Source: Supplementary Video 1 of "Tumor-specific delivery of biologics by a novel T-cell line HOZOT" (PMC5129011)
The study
The authors load HOZOT, a T-cell line from human umbilical cord blood, with an oncolytic adenovirus (OBP-401/F35) and test whether the cells can serve as carriers of the virus to human cancer cells, in culture and in mice.

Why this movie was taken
It is part of the tests on three-dimensional tumour spheres. A sphere of SW620 human colorectal cancer cells, grown in low-attachment culture, is filmed after virus-loaded HOZOT cells are added. The HOZOT cells had been infected (5 MOI, 24 h) and washed to remove virus not taken up. The virus carries GFP under the CMV promoter, and its replication genes are under the telomerase (hTERT) promoter; green reports GFP made in cells carrying the virus, HOZOT or cancer cells alike. Green is overlaid on a grey transmitted-light image, in one panel. The methods name an FV10i time-lapse confocal microscope. The recording spans 48 h after treatment; frame interval and scale are not given, and no clock or scale bar is visible in the frames supplied.

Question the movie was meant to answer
After virus-loaded HOZOT cells are added, does the GFP signal in and around the sphere change, where and when, and what happens to the sphere and the surrounding cells?

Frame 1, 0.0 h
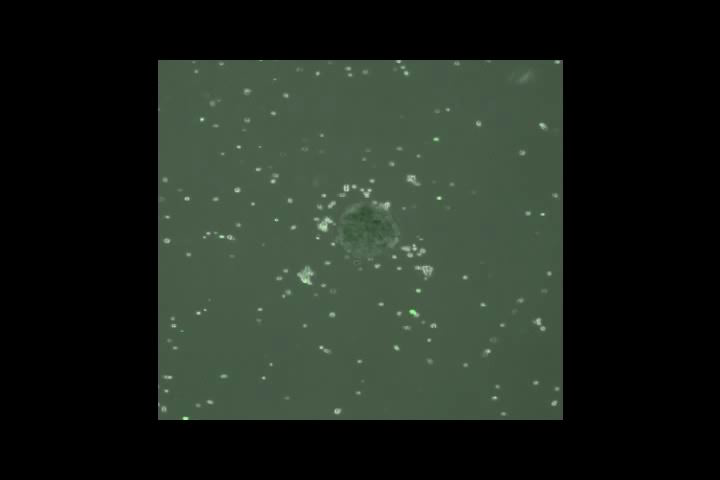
The SW620 cancer cells have packed into a compact sphere, thick enough at its centre to block the light, with a paler rim where the cell layer thins. Around it lie small, round, bright cells, single or in clumps, most of them presumably the added HOZOT cells, though a few could be cells shed from the sphere. Several already sit close to its edge, but one frame cannot tell whether they migrated there or simply settled.

HOZOT cells act here as virus carriers. The F35 fibre in the virus's name suggests entry through CD46; a comparable Ad5 virus with the F35 fibre enters primary T cells, which lack the ordinary adenovirus 5 receptor (PMC13705385). Once inside a cell, the CMV promoter can drive GFP without replication, whereas the telomerase promoter restricts replication to telomerase-active cells, such as most cancer cells. The experiment asks whether carriers hand virus to the sphere; other work reports HOZOT cells entering cancer cells, one possible route besides virus release.

At the start, only a few scattered cells show strong GFP, with weaker signal in some clumps, so GFP level varies widely among carriers; dim cells may still hold virus. The sphere has only a faint, even glow slightly above background. Newly delivered virus could not yet have made GFP, so this is more likely autofluorescence, and the sphere gives an apparently uninfected baseline.

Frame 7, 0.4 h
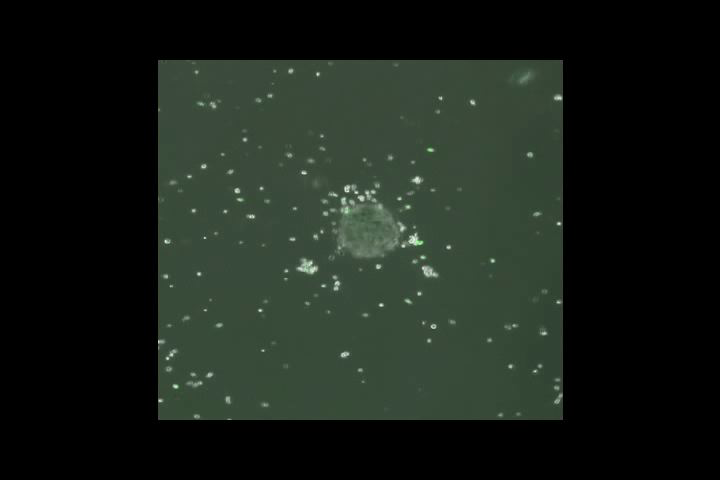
Carriers are gathering on the sphere within minutes, so contact between virus-loaded HOZOT cells and the cancer cells comes early. A clump beside the sphere shifts along its flank, then lodges against the rim and loosens into neighbouring cells, while a loose group on the opposite side draws closer and tightens. A strongly GFP-positive cell, probably the same one throughout, covers roughly a sphere's diameter to join that second group. T cells can crawl this fast, but the unattached cells could also be rolling, settling or carried by currents; directed attraction to the tumour is not established. Clumping probably reflects T-cell adhesion.

A small GFP patch now marks the contact site at the rim. It arrives with the clump, and minutes are too short for newly delivered virus to produce visible GFP, so the protein was most likely made in the carriers. The sphere keeps its outline; its paler centre accompanies a field-wide brightness change and is not evidence of injury.

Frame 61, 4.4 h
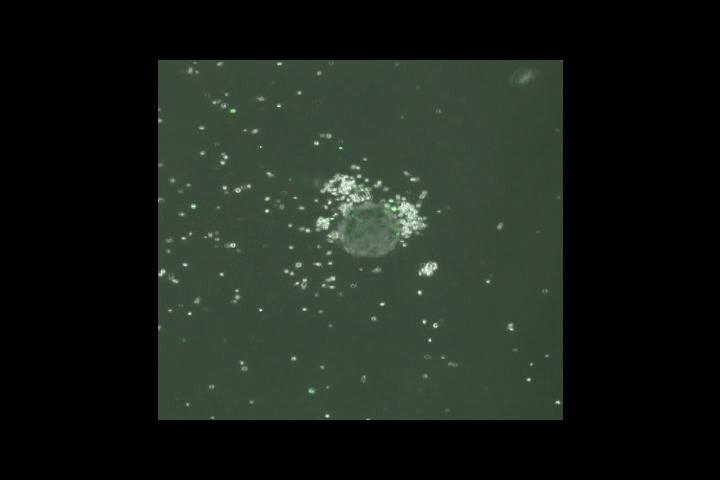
The carriers' early contacts have grown into two large crowds pressed against the SW620 sphere, bringing many more virus-loaded cells within reach of the cancer cells. Most of the build-up is over by about 3 h. After that the crowd on one flank compacts, while the other keeps changing shape, so its cells are only loosely held. T-cell adhesion to each other probably adds to these crowds, since many members lie several cells away from the rim.

Recruitment is lopsided: the opposite pole stays almost bare, and one nearby clump holds its distance throughout. Free cells also thin out mainly on one side of the field, so drift or uneven settling may contribute alongside crawling or attraction.

Strong GFP collects where the compact crowd meets the rim, then breaks into smaller points. The earlier rim patch does not persist, which fits mobile carriers. Four hours is early for GFP from newly infected cancer cells, and the sphere's interior signal remains too faint to show transfer. Its outline is intact, with no visible killing.

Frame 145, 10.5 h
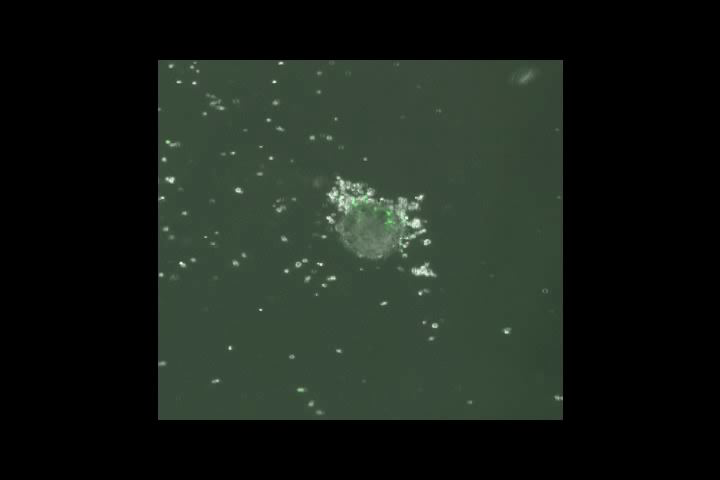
The carriers tighten their hold on the SW620 sphere, and GFP now persists inside its outline instead of passing along the rim. By about 5.4 h a bright GFP focus lies just inside the margin beside one crowd. It stays there, elongating and then splitting into several points, while weaker GFP builds beneath the other crowd from about 6.4 h and remains.

Bright cell-sized foci that appear within an hour, next to already GFP-positive carriers, are most simply HOZOT cells moving onto or into the outer cancer-cell layers. A flat view cannot separate these. The later, fainter signal could include the first infected cancer cells, since CMV-driven GFP can appear within hours of adenovirus entry, but transfer is still unproven.

The looser crowd draws in against the rim and nearly bridges to the other, which thins and frays. Some carriers may have entered the sphere; others may have left. The opposite pole stays almost bare, and the sphere remains whole.

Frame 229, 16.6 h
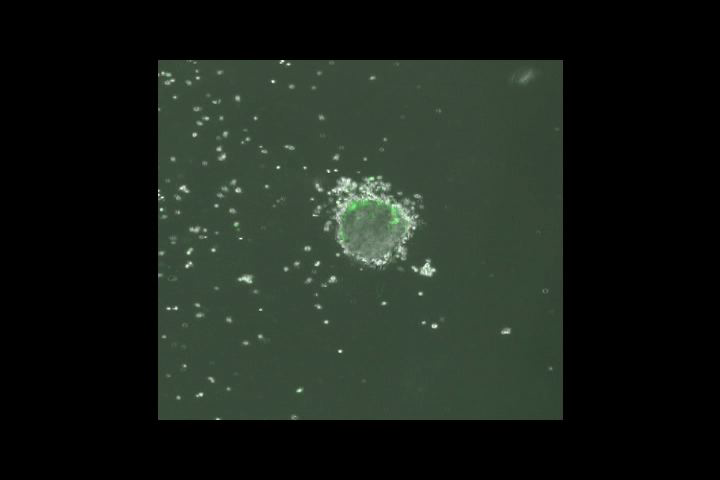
The infection now probably reaches the SW620 cells themselves: GFP spreads from separate foci into a broken arc just inside the sphere's margin, along the side where carriers have crowded since about 4 h. The arc fills in gradually from about 12.5 h, reaches one flank at about 14-15 h and is brightest at 16.6 h. This slow, stationary rise beneath a mostly GFP-dim collar suits new CMV-driven expression in outer cancer cells, hours after contact. Embedded carriers, or rising GFP within them, could still contribute.

The sphere also begins to spread. After keeping its margin for ten hours it widens, and its body turns more translucent, as expected of a ball of cells flattening onto the dish. From about 12 h a bright fringe appears along the formerly bare pole, and by 13.6 h it lines nearly the whole rim. It could be carriers moving round the surface from the loosening, merging crowds, or the sphere's own outer cells rounding up or spreading outward; no crowd is seen arriving at that pole. Unattached cells do become more numerous on one side of the field, so newcomers drift or crawl in. The fringe at the pole shows little GFP, the core shows no clear GFP, and the sphere remains whole.

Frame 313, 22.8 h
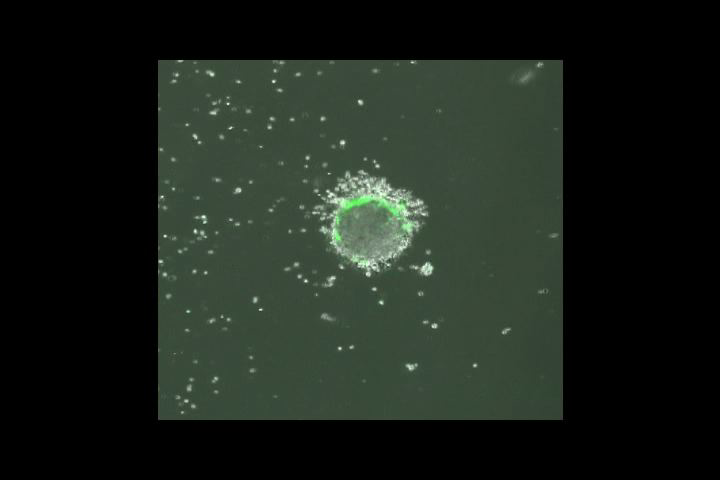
The SW620 sphere's outer layer now probably holds many virus-infected cells making GFP. The broken arc beneath the thickest carrier crowd fuses by about 19.7 h into a bright, nearly continuous band, then extends further along both flanks. It holds its place while individual GFP-positive cells in the collar come and go, strengthening the case for expression in resident cancer cells over passing carriers; embedded carriers remain possible. Telomerase-driven replication may be multiplying viral genomes, and so GFP templates, but continued protein build-up from the first infections could look the same.

Weaker patches appear to one side of the formerly bare pole from about 18.7 h and shift between neighbouring sites. The rest of that pole stays GFP-dim, although a bright fringe has lined it for some ten hours, so having cells at the rim is not enough to give prompt GFP there. Fewer virus-loaded carriers, or a fringe made largely of cancer cells, would explain this.

The core stays without clear GFP; hypoxia in the depth of spheroids can confine adenovirus to the rim (PMC13194710), though thickness could also hide deep signal. The sphere keeps spreading: its body is now roughly a fifth wider than at the start and paler, and the collar around it has loosened into a ragged fringe. That is growth or flattening, not collapse.

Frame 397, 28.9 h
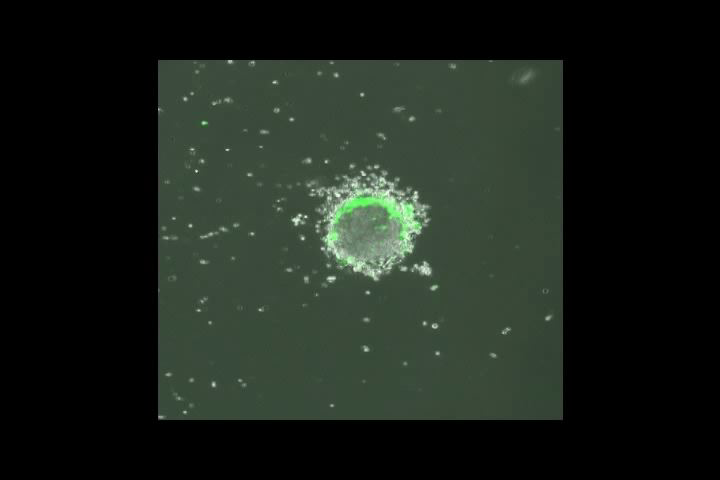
The infection keeps building in the SW620 sphere's outer layer, and GFP now also appears outside and inward of that layer. The band beneath the main carrier crowd thickens and brightens gradually without shifting, as expected if resident infected cells keep making GFP, probably helped by telomerase-driven copying of viral genomes.

On one flank, a faint GFP patch just outside the band at 23-24 h grows, is distinct by about 25.8 h and forms a broad, clumpy zone in the collar by 28.9 h. It could be infected cancer cells rounding up or spreading out from the rim, or carriers whose own GFP is rising.

Small GFP foci also appear inward of that flank from about 25.5 h, and one persists close to the same site. A day after first contact, virus released from the first infected cells could be reaching neighbours, but embedded carriers or infected cells on the sphere's upper or lower surface would look the same. Other faint foci flit over the face within minutes near 28-29 h, which suits moving cells.

The formerly bare pole stays weakly positive. The collar grows wider and more ragged while the body continues to broaden and pale, so spreading of the cells may explain the loosened margin as well as an early cytopathic effect would. There is no clear lysis.

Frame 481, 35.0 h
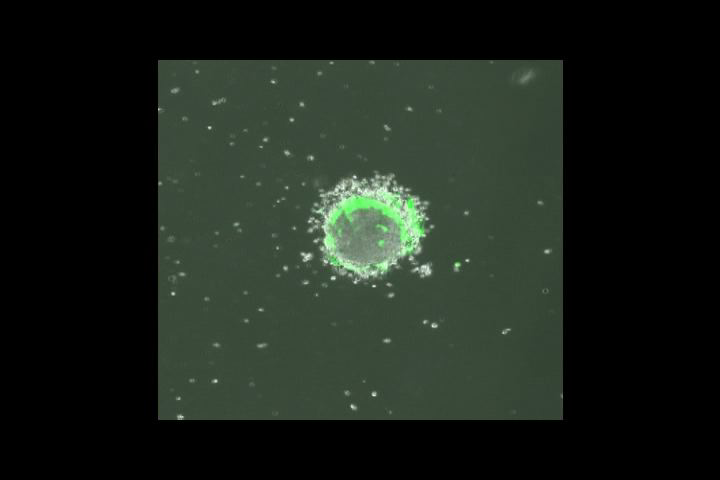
The infection now nearly rings the SW620 sphere, probably because infected outer cells keep making GFP while further cells along the rim begin to. The band under the main carrier crowd thickens, and both flanks fill in. Around the formerly bare pole, scattered patches join into a weak but almost continuous arc by 34-35 h, nearly a day after the fringe formed there. That long lag could mean few virus-loaded carriers, or virus arriving from neighbouring infected cells.

GFP over the sphere's face comes in two kinds. One focus beside the flank persists throughout, and a second, faint at 29 h and distinct by 32 h, stays beside it; both brighten in place, which favours infected cancer cells. Meanwhile at least one small GFP-positive cell roams: foci cross the face between 29 and 35 h, much of the way across within an hour or two, and the short spur at the band's inner edge at 35 h is probably such a cell arriving there. That speed suits a crawling carrier, so GFP-positive HOZOT cells are probably still alive on or in the sphere. Depth is unresolved.

On the earlier GFP-rich flank, collar cells form a broader, brighter zone, and weaker GFP spreads into the collar over the main band. The body broadens towards an oval and the outer margin moves further out, so the sphere is still spreading, with no widespread lysis visible.

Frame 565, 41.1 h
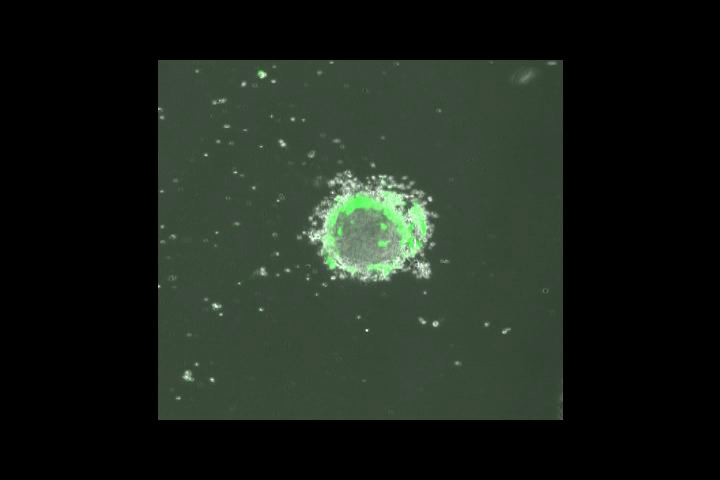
The labelled collar now reorganises more than it grows, probably as virus-damaged SW620 cells loosen from the rim. On the GFP-rich flank a dark gap opens at about 35.5 h, and by 38 h the labelled collar cells form a crescent partly separated from the band by dimmer cells. A second patch beside it, over the main band, broadens steadily. Groups of GFP-positive cells lifting off together would fit an adenoviral cytopathic effect weakening adhesion, but carriers gaining GFP, or cancer cells spreading outward, could build the same patches. The collar also closes on the clump that had long kept its distance. The outward spread of the whole assembly slows and nearly stops by about 40 h; cell damage or the end of flattening could each explain that.

Over the sphere's face, the two foci near this flank persist, and one near the opposite flank becomes distinct by about 36 h, as expected of resident infected cells. The spur seen at 35 h is gone within half an hour, as expected of a moving cell. GFP at the formerly bare pole thickens into clumps, with gaps remaining. The paler, broadened body persists: outer-layer damage is plausible, but core lysis is not visible.

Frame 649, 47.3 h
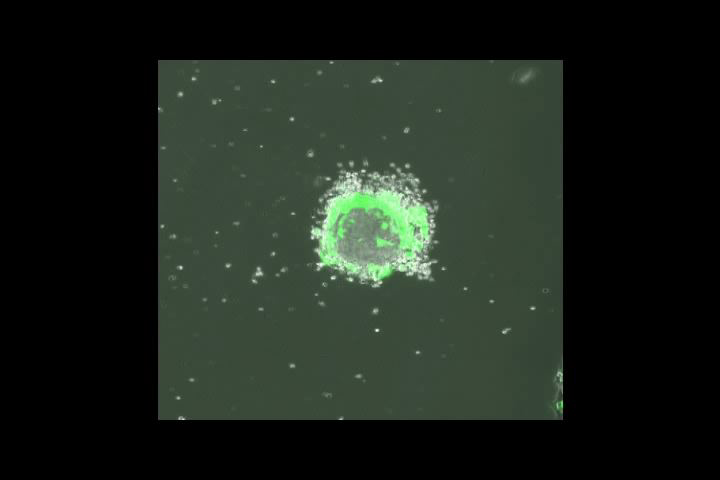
The infection now extends further over the SW620 sphere's face while its labelled margin stays loose, as expected if resident cancer cells carry it forward. A focus near the GFP-rich flank grows into a wedge by about 44 h and holds its place. Near the opposite flank, isolated foci multiply into a broken row just inside the band by 45-47 h. Virus passing between neighbours would explain this, though late GFP onset in cells infected earlier, or infection of the sphere's upper or lower surface, would look the same. Small foci nearer the centre move from place to place between about 44 and 46 h, crossing part of the face in well under an hour; they are probably motile GFP-positive carriers and do not establish core infection.

The detached crescent becomes bridged to the band by GFP-positive cells, and a labelled clump bulges from the formerly bare pole. The collar stays broad and ragged but hardly widens further, and it still mixes carriers with possible shed or spreading cancer cells. At the field's edge a separate cell mass creeps into view, already present at about 41 h and GFP-positive by about 44.6 h, probably another infected cluster spreading.

Most of the central body remains GFP-dim and unbroken: by nearly 48 h, the movie supports probable viral transfer and possible outer-layer damage, not destruction of the sphere.

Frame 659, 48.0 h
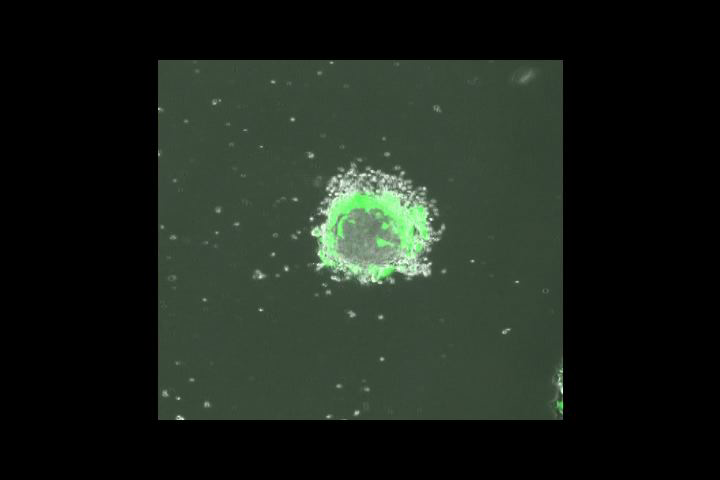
The SW620 sphere ends the recording with its infected outer layer in place and little further change, as expected over under an hour when GFP builds up over hours. The band, the wedge near the GFP-rich flank and the clump at the formerly bare pole hold their positions, supporting expression in resident, probably cancer, cells. Near the opposite flank, the broken row joins into a more continuous streak from about 47.5 h. That is too quick for a new round of infection, so GFP rising in already infected cells, or those cells shifting together, is more likely. The faint central focus disappears, like the moving ones before it, which again argues against established core infection.

Collar cells keep rearranging and many unattached cells still change position, so some carriers may remain motile, though drift could also move them. The central body stays GFP-dim and unbroken, wider and more translucent than at the start. The movie therefore ends with probable viral transfer and a spread, loosened margin; whether the sphere would later lyse is not shown.

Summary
Virus-loaded HOZOT T cells collect on a sphere of SW620 cancer cells and probably pass virus to its outer layer, where infected cells would make CMV-driven GFP and telomerase-driven replication could amplify the virus. At 0 h only scattered carriers are strongly GFP-positive. Carriers touch the sphere within minutes and form two crowds by about 3–4 h. Early GFP foci at the margin, from about 5.4 h, are most simply carriers. A stationary arc fills in beneath the crowds from about 12.5 h, becomes a nearly continuous band by 19.7–22.8 h and nearly encircles the sphere by 34–35 h. From about 11–12 h the sphere also spreads: its body widens and turns translucent, a bright fringe forms around it, and the outer margin moves outward until about 40 h. GFP builds in the collar from about 24 h, forming a crescent by 38 h, and fixed foci enlarge over the sphere's face until 48 h while other GFP-positive cells roam across it. The central body remains unbroken and largely GFP-dim.

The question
GFP clearly increases in and around the sphere: at 0 h there is only a faint, even background glow, then signal is focal near carriers at 10.5 h, banded at 22.8 h, and broad across rim and collar at 41.1 and 48.0 h. Surrounding cells gather unevenly, then a ragged collar forms; the sphere broadens and loosens at its edge without collapsing. The movie therefore answers where and when GFP changes clearly, but transfer and killing only partly. Slow, stationary growth of the band favours infected cancer cells, yet no marker separates them from embedded carriers. One flat view cannot resolve the core, no death marker is present, and no free-virus or unloaded-HOZOT comparison is shown. The paper's second movie, described as following similar spheres for 5 days, shows them spread first and later shrink as GFP fills them, so 48 h may be too short for killing.

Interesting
First, GFP rises first beneath the early carrier crowds, which suggests local delivery, but contact alone does not set the timing. Most of the opposite pole gains a bright fringe at about 12 h and lasting GFP only at about 30–32 h. Few carriers there, or a fringe of cancer cells reached later by virus from neighbours, would explain the lag. I am moderately confident of the first point, less of the second; separately labelled carriers, virus-neutralising antibody and a free-virus control would test both.

Second, fixed and moving GFP behave differently over the face. Fixed foci brighten for many hours, as infected tumour cells would; small foci cross much of the face within an hour or two at 29–35 h and again at 44–46 h, as crawling carriers would. The motion is clear, the identities are inferred; a T-cell marker would settle them.

Third, the labelled layer thickens around a GFP-dim centre while the whole sphere broadens. Flattening and outward spreading of cancer cells, added carriers and cytopathic loosening could all widen the collar. Adenovirus is confined to the rim of other tumour spheroids, where hypoxia is one proposed reason (PMC13194710). My confidence is low to moderate; sectioned spheres stained for viral proteins, cell type, hypoxia and death would help.

